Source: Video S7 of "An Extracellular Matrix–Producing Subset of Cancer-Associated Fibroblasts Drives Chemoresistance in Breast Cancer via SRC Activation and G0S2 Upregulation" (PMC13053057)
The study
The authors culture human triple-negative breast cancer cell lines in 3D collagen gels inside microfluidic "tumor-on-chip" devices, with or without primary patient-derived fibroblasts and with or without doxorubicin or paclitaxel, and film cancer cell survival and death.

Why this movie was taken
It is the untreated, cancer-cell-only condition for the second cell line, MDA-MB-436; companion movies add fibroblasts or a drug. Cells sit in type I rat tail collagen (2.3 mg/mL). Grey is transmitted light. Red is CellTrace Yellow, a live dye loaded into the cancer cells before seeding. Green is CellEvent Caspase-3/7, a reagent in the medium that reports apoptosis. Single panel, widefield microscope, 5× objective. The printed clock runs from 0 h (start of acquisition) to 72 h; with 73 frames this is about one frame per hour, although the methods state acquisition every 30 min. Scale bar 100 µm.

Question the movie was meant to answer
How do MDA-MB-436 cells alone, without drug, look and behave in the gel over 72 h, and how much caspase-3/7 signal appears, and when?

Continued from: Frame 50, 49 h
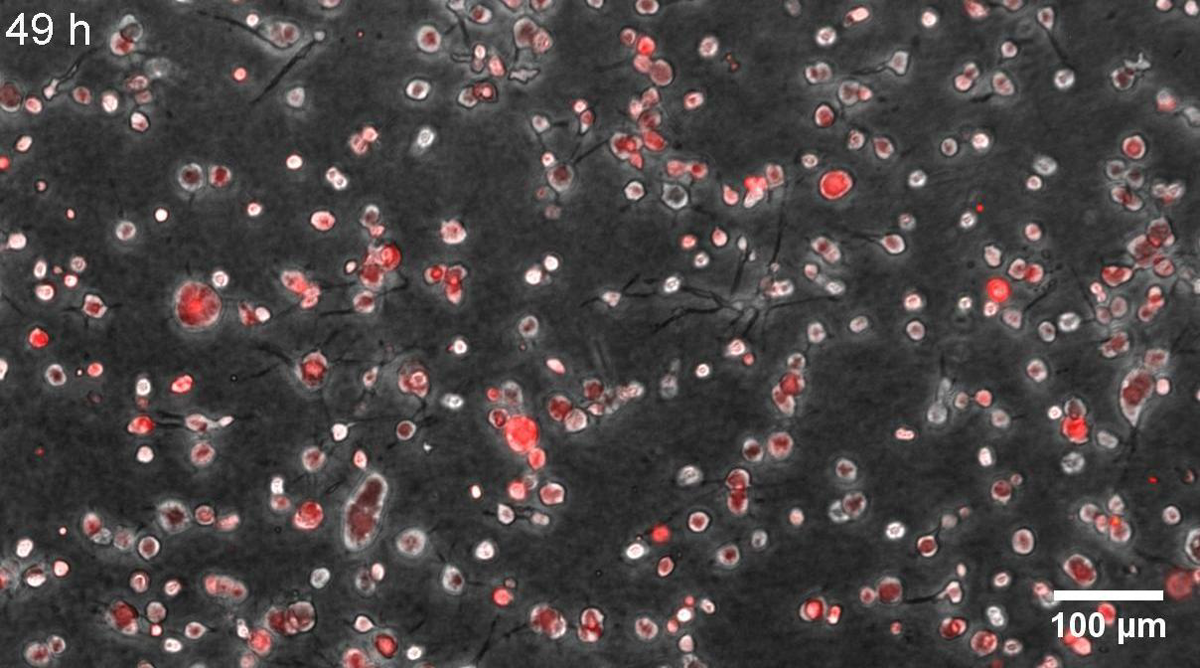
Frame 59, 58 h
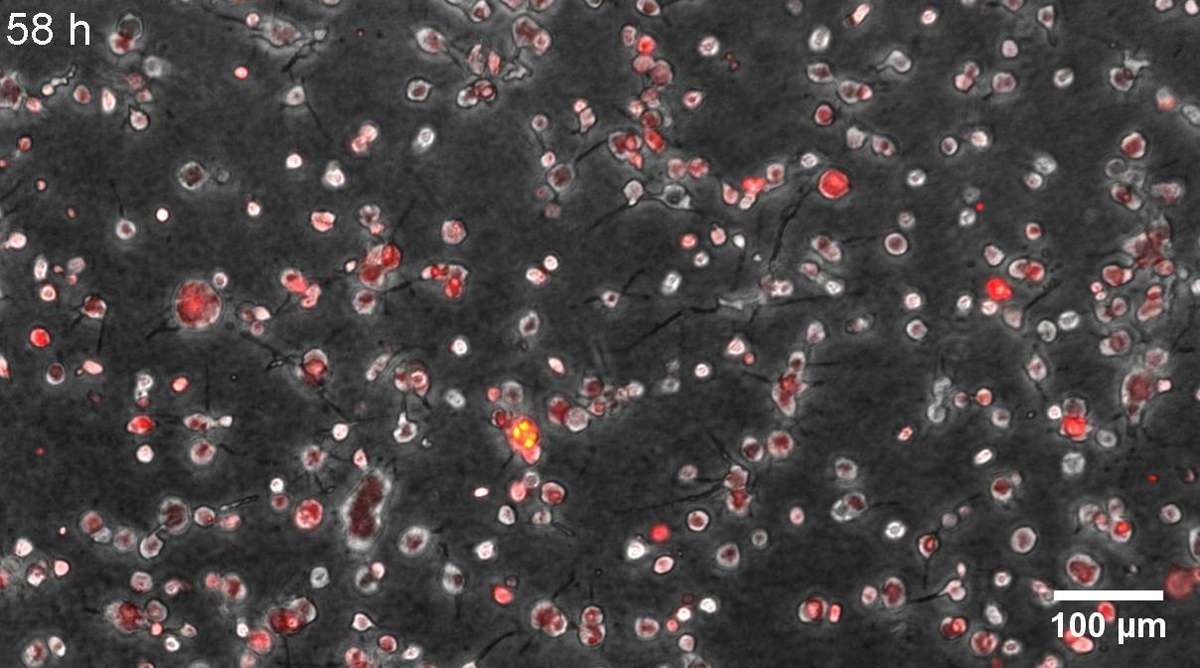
The bright giant MDA-MB-436 cell enters apoptosis, the movie's clearest caspase-3/7 event. It compacts into a smooth sphere by 52 h, begins to signal around 54 h, shows three or four bright foci by 55–57 h, and by 58 h its body is narrower and irregular. Because cleaved reporter binds DNA, the foci probably mark several nuclei or nuclear fragments; engulfed or tightly packed cells remain possible. Mitotic failure or unrepaired DNA damage, plausible in BRCA1-mutant giants, could be the trigger, but neither is visible.

Rounding preceded this death, yet other giants rounded and recovered, so rounding alone does not predict it. The elongated giant does the opposite: from 54 h it spreads a broad, granular margin with fine spikes and shows no caspase signal. Smaller cells keep extending processes, including a radial set from one lower mid-field cell.

Other cells die or are injured in different ways. A body cut by the lower edge carries a caspase-3/7 signal from 53 h that is strongest at 57 h and gone at 58 h, and one strongly labelled cell left of the bright giant signals only at 55 h, then loses about a third of its CellTrace. At upper left, a strongly labelled round cell loses over 80% of its CellTrace between 51 and 52 h and leaves a faint remnant without any caspase signal, which looks like lytic death. The earlier signal in the lower-right cluster has faded.

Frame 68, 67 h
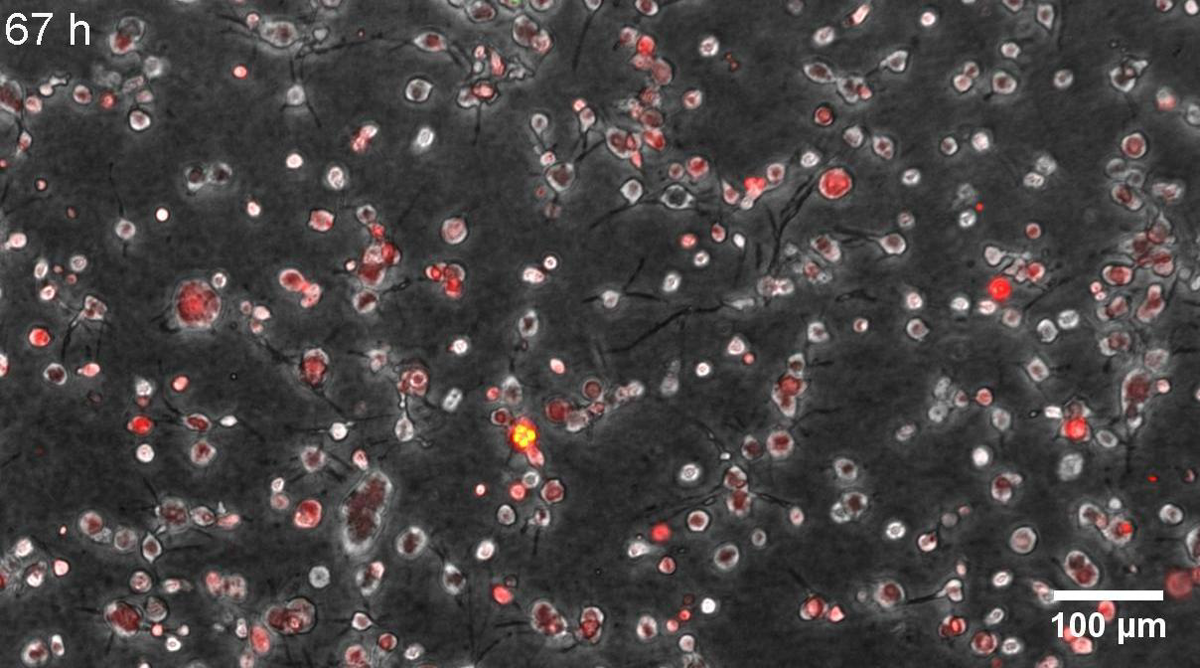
The bright giant MDA-MB-436 cell continues its apoptosis: caspase-3/7 signal stays strong in several foci from 58 to 67 h, and by 67 h they form a tight, lobed cluster. This persistence fits cleaved reporter held on DNA in condensing nuclei or nuclear fragments of a cell that has not recovered. The elongated giant nearby keeps its spread, pale margin without caspase signal, so giant size alone does not commit a cell to death.

A second caspase event is brief. A process-bearing cell in the lower right ruffles or blebs at 59 h, carries a bright signal from 60 to 62 h, loses its long process and rounds; CellTrace, already falling, ends at about half its 58 h level. It still looks refractile afterwards, so it may be dying or may have taken up an apoptotic fragment.

At upper left, a weakly labelled round cell reorganises into lobes at 61–62 h, and a second body grows where its dead neighbour's faint remnant lay. By 66–67 h CellTrace is shared almost equally between the two, with a total close to that at 62 h, which favours division. The gradual transfer and the remnant keep uptake or a cell coming into focus possible.

Protrusive growth continues: the processes below the upper-right giant multiply and branch, and a small cell near the elongated giant becomes pear-shaped as its neck reaches toward a neighbour. A faint caspase-like speck at the top edge at 67 h is unconfirmed.

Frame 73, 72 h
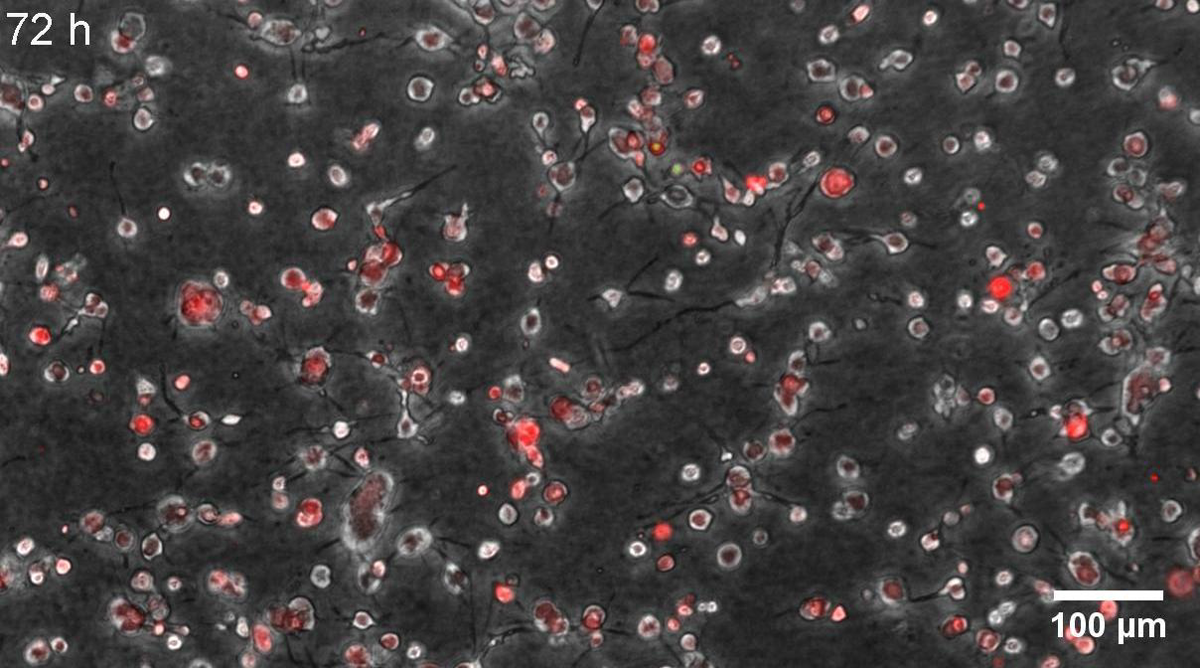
The bright giant MDA-MB-436 cell has probably moved from apoptosis to membrane rupture (secondary necrosis). Its intense caspase-3/7 signal vanishes between 67 and 68 h and stays absent, while its labelled body keeps a softer, irregular outline and loses about a quarter of its CellTrace by 72 h. Rupture could release the reporter or its DNA while much of the protein-bound dye stays trapped in the large body; in other cancer cells a soluble caspase sensor is also lost suddenly at secondary necrosis (PMC5253725). A temporary detection failure cannot explain the loss at 71–72 h, when other cells show weak signal, but no membrane-integrity dye is present to confirm rupture.

By 71–72 h, weak caspase signal marks one CellTrace-labelled cell that had rounded at 69 h and a paler body in the upper mid-field cluster, possibly newly dying; the top-edge speck does not persist.

Living cells remain active: a round cell below that region's left side grows paired horns from 68–69 h, and another nearby sends out a long process by 71 h. Processes below the upper-right giant thin out. The candidate daughters at upper left remain paired. Without drug, detectable apoptosis stays rare through 72 h.

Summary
MDA-MB-436 cells alone in collagen survived mostly as rounded, nearly stationary cells that probed the matrix with protrusions. Such protrusions normally grip fibres through integrins and pull through actomyosin. Almost all cells were round at 0 h. By 5 h many had thin processes, and from about 8–13 h individual cells became spindle- or pear-shaped, often reversibly. Dark, process-like lines covered nearly four times more area at 72 h than at 0 h, yet bodies that could be followed throughout moved a median of only about 4 µm, so extension was poorly coupled to translocation. Growth was interrupted once: many cells retracted at 21 h, process cover fell about 30% by 24 h, and it regained its earlier level by about 39 h. Giant cells alternated between rounding and spreading. One spread a broad margin from 54 h and kept it. Another compacted by 52 h, showed caspase-3/7 activity from about 54 to 67 h, then lost that signal, probably as its membrane ruptured. One clear probable division occurred at 1–3 h and a second candidate at 61–67 h; no obvious population growth followed.

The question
The movie answers this partly. It shows clearly that untreated cells persist for 72 h, mostly rounded and in place, with increasing protrusion (compare 0, 13, 49 and 72 h). Visible caspase-3/7 activity is rare among some three hundred cells, but begins early and is scattered: a flash at 5 h, one weak cell at 11–21 h, one cell from 23 h that fades by about 50 h, one at 27–31 h, brief signals at 32, 39 and 55 h, a lower-edge body at 53–57 h, the giant at 54–67 h, one cell at 60–62 h, and two weak signals at 71–72 h. There is no broad wave. Caspase signal misses some death: at least two cells lost about 80% of their CellTrace within an hour (46–47 and 51–52 h) without showing any. Total death therefore remains uncertain, because signals can also vanish between frames, and one widefield view has no positive control or replicate.

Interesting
1. CellTrace falls in most bodies beyond what imaging explains. About 22% is lost in one hour at 20–21 h even from inert specks, so that step is optical. From 24 to 72 h, though, trackable bodies fall to a median of about 40% while two compact labelled bodies keep about 80–90%, without a matching rise in cell number. Protein turnover or leakage probably outweighs division, and bright bodies may be metabolically inactive or dead. Fading: confident; cause: low confidence. Test with EdU, a viability dye and unilluminated controls.

2. Giant cells differ in fate: one dies with several caspase-positive foci, while another enlarges its spread outline and survives. They could be polyploid cells with different DNA damage or mitotic history, though fusion or engulfment is possible. Different fates: confident; polyploidy: moderate to low. Test with H2B and membrane reporters, DNA content and γH2AX.

3. Retraction at 21 h coincides with the drop in dye brightness. In the untreated fibroblast co-culture movie, two similar brightness steps, at other times, each came with about a 14% fall in process cover. An interruption of imaging or incubation that transiently weakens adhesion would explain both, and such steps could be mistaken for biology when conditions are compared. Coincidence: fairly confident; cause: low confidence. Test with temperature, medium and acquisition logs, then with deliberate cooling, traction measurement and ROCK or integrin inhibition.

